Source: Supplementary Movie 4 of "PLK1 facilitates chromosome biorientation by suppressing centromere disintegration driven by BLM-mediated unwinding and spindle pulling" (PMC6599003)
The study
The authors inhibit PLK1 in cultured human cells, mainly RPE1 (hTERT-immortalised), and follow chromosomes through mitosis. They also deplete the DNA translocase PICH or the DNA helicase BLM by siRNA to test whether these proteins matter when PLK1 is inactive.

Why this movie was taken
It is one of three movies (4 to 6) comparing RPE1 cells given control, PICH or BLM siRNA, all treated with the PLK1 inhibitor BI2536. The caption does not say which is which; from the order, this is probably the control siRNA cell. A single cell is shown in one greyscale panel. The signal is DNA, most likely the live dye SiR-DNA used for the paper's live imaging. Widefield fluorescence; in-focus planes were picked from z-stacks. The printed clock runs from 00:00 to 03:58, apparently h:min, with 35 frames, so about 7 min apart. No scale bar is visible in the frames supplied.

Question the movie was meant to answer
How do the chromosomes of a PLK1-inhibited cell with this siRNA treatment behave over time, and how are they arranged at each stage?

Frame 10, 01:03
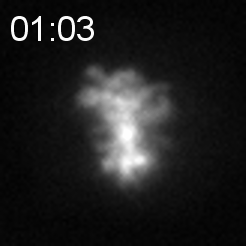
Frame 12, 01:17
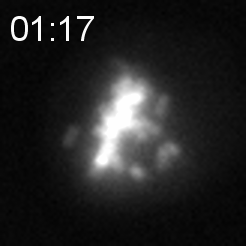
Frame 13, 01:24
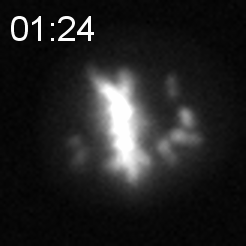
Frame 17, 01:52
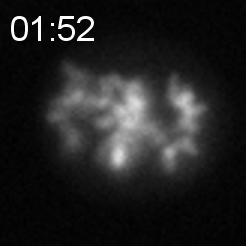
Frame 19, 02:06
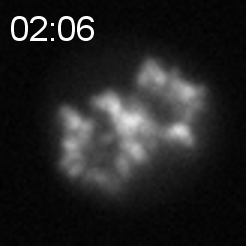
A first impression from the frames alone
A nearly complete plate is built, then dismantled toward both poles without anaphase. Seen: no clearly separate chromosomes at 01:03-01:10; a plate flanked by outliers at 01:17-01:24; two polar arcs by 01:52; less than a third of visible DNA at the equator by 02:06, down from more than half at 01:24. Many chromosomes stay in the middle and no matched sister sets separate. The spindle can therefore congress chromosomes under BI2536 but the cell cannot keep them aligned. Inference: the failure comes after alignment, which fits centromeres giving way under sustained pulling or end-on attachments failing to mature. If this is the control cell, the plates kept in the PICH and BLM siRNA movies favour the centromere explanation, but siRNA identity and one cell per condition limit this.

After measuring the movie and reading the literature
Aligned chromosomes scatter when PLK1 is blocked
In this one human cell with the mitotic kinase PLK1 blocked, chromosomes gather into a nearly complete plate and then leave it on both sides within about 40 minutes without dividing; this is the 'metaphase collapse' that the source paper itself reports and counts.

What cannot be tested comes first. This movie has only a DNA label, one focal plane per time and no siRNA label, so why the chromosomes leave the plate in this cell cannot be tested here, and complete alignment cannot be proven.

What is seen, in one of one cell, is a plate that forms and then empties on both sides. Bodies detached at 00:56 are no longer separate at 01:03-01:10, though arms protrude. Free bodies appear on both sides from 01:17, arcs form by 01:45, and a figure-8 with a central remnant by 02:06. The share of DNA in an equatorial band rises from 0.53 to 0.68 by 01:24, then falls to 0.37; distant signal rises from 0.02 to 0.30. Total signal does not fall and no frames repeat. No sister masses separate. Against the first reader, 'less than a third' at 02:06 is not reproduced (0.34-0.37, the floor of the measure), and the tightest plate comes after the first losses.

Elsewhere, 4 of 4 clear-plate BI2536 cells later scatter: three in Movie 1 and one in Movie 3. The single ProTAME-only cell keeps its plate. In Movies 5 and 6, 5 of 6 followed cells hold a bar for 70 min or more; one in Movie 5 never has a lasting clean bar, and in Movie 6 rotation can mimic loss.

The paper reports all this. It names metaphase collapse and says maintenance, not establishment, fails; counts it in Fig. 1 and Supplementary Fig. 4; shows figure-8 and polo series in Supplementary Fig. 1; and compares control, PICH and BLM siRNA in Fig. 8c with 50, 60 and 57 cells. The first reader's centromere inference is the authors' conclusion, supported by kinetochore loss and by BLM and PICH dependence, and drawn in Fig. 9. Results that limit it: plate durations overlap widely between siRNAs, nocodazole reduces arm dislocation but not, significantly, partial splitting, and shape alone is not diagnostic. Attachment failure is kept by the authors as a second route and is supported independently for Plk1-astrin. Cohesion fatigue looks similar, and some ProTAME cells do collapse, but it fits poorly with so early an onset.

I put 75% on centromere failure as the main cause in this cell and 97% on the event being the paper's own metaphase collapse. Nothing of substance is left as new.

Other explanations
1. Attachment instability as the main cause. For: established PLK1 role; the authors invoke it for late polo misalignment; PMC7803464 shows plate-maintenance loss by this route. Against: plate prolongation after PICH/BLM depletion. DNA-only images cannot separate it in this cell. About 18%; contribution is more likely.
2. Cohesion fatigue. For: similar scattering under pulling; some ProTAME cells also collapse in Fig. 1c. Against: onset here within about 14 min of the 01:03-01:10 alignment; ProTAME plates usually last much longer; the paper reports cohesed chromosomes. About 3%.
3. Outliers never aligned, or focus/rotation. For: single planes, bodies free at 00:56. Against: none separate at 01:03-01:10, total signal stable, progressive two-sided increase. About 7% for the first outliers (01:17-01:24), under 2% for the whole collapse. Rotation does matter in Movie 6, where bars and rosettes interchange.
4. Anaphase. Against: no matched masses, central remnant, still condensed at 03:58; 0 of 58 BI2536 cells in Fig. 1b. Under 1%.

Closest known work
Nearest: PMC6599003 (opened; source). Same observation, same two explanations, quantified in many cells; nothing of substance is left as new.
PMC6816413 (opened; authors' commentary): restates figure-8 as centromere-driven and polo as attachment-driven.
PMC12373852 (opened, passages; same topic, 2025): BLM mutants impair PLK1i-induced centromere unwinding and breakage; fixed-cell mechanism rather than this live sequence in the passages read.
PMC7803464 (opened, passages): Plk1-astrin needed for plate maintenance in HeLa under MG132; same maintenance failure, different mechanism.
PMC3149067 (opened, passages): scattering after prolonged metaphase arrest; similar picture, caused by partial cohesion loss.

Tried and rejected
Segmented-piece counts: polar arcs merge with the plate. Band fraction after 01:52: at its floor. Automatic aspect-ratio tracks: tracks swap or merge in crowded Movie 1 and Movie 6, and tilted plates read as round, so cell counts were made by eye with the tracks as support. In Movie 6 the lower-right cell turns from bar (ratio 2.5-3.0 for 12 frames) to rosette (1.0-1.1); this may be loss or rotation, and its plate of about 80 min lies within the siCTRL spread. My first report said plates 'last much longer' in Movies 5 and 6 without counts; that is narrowed to 5 of 6 cells. Its statement that nocodazole sensitivity backs centromere splitting is narrowed to full dislocation.

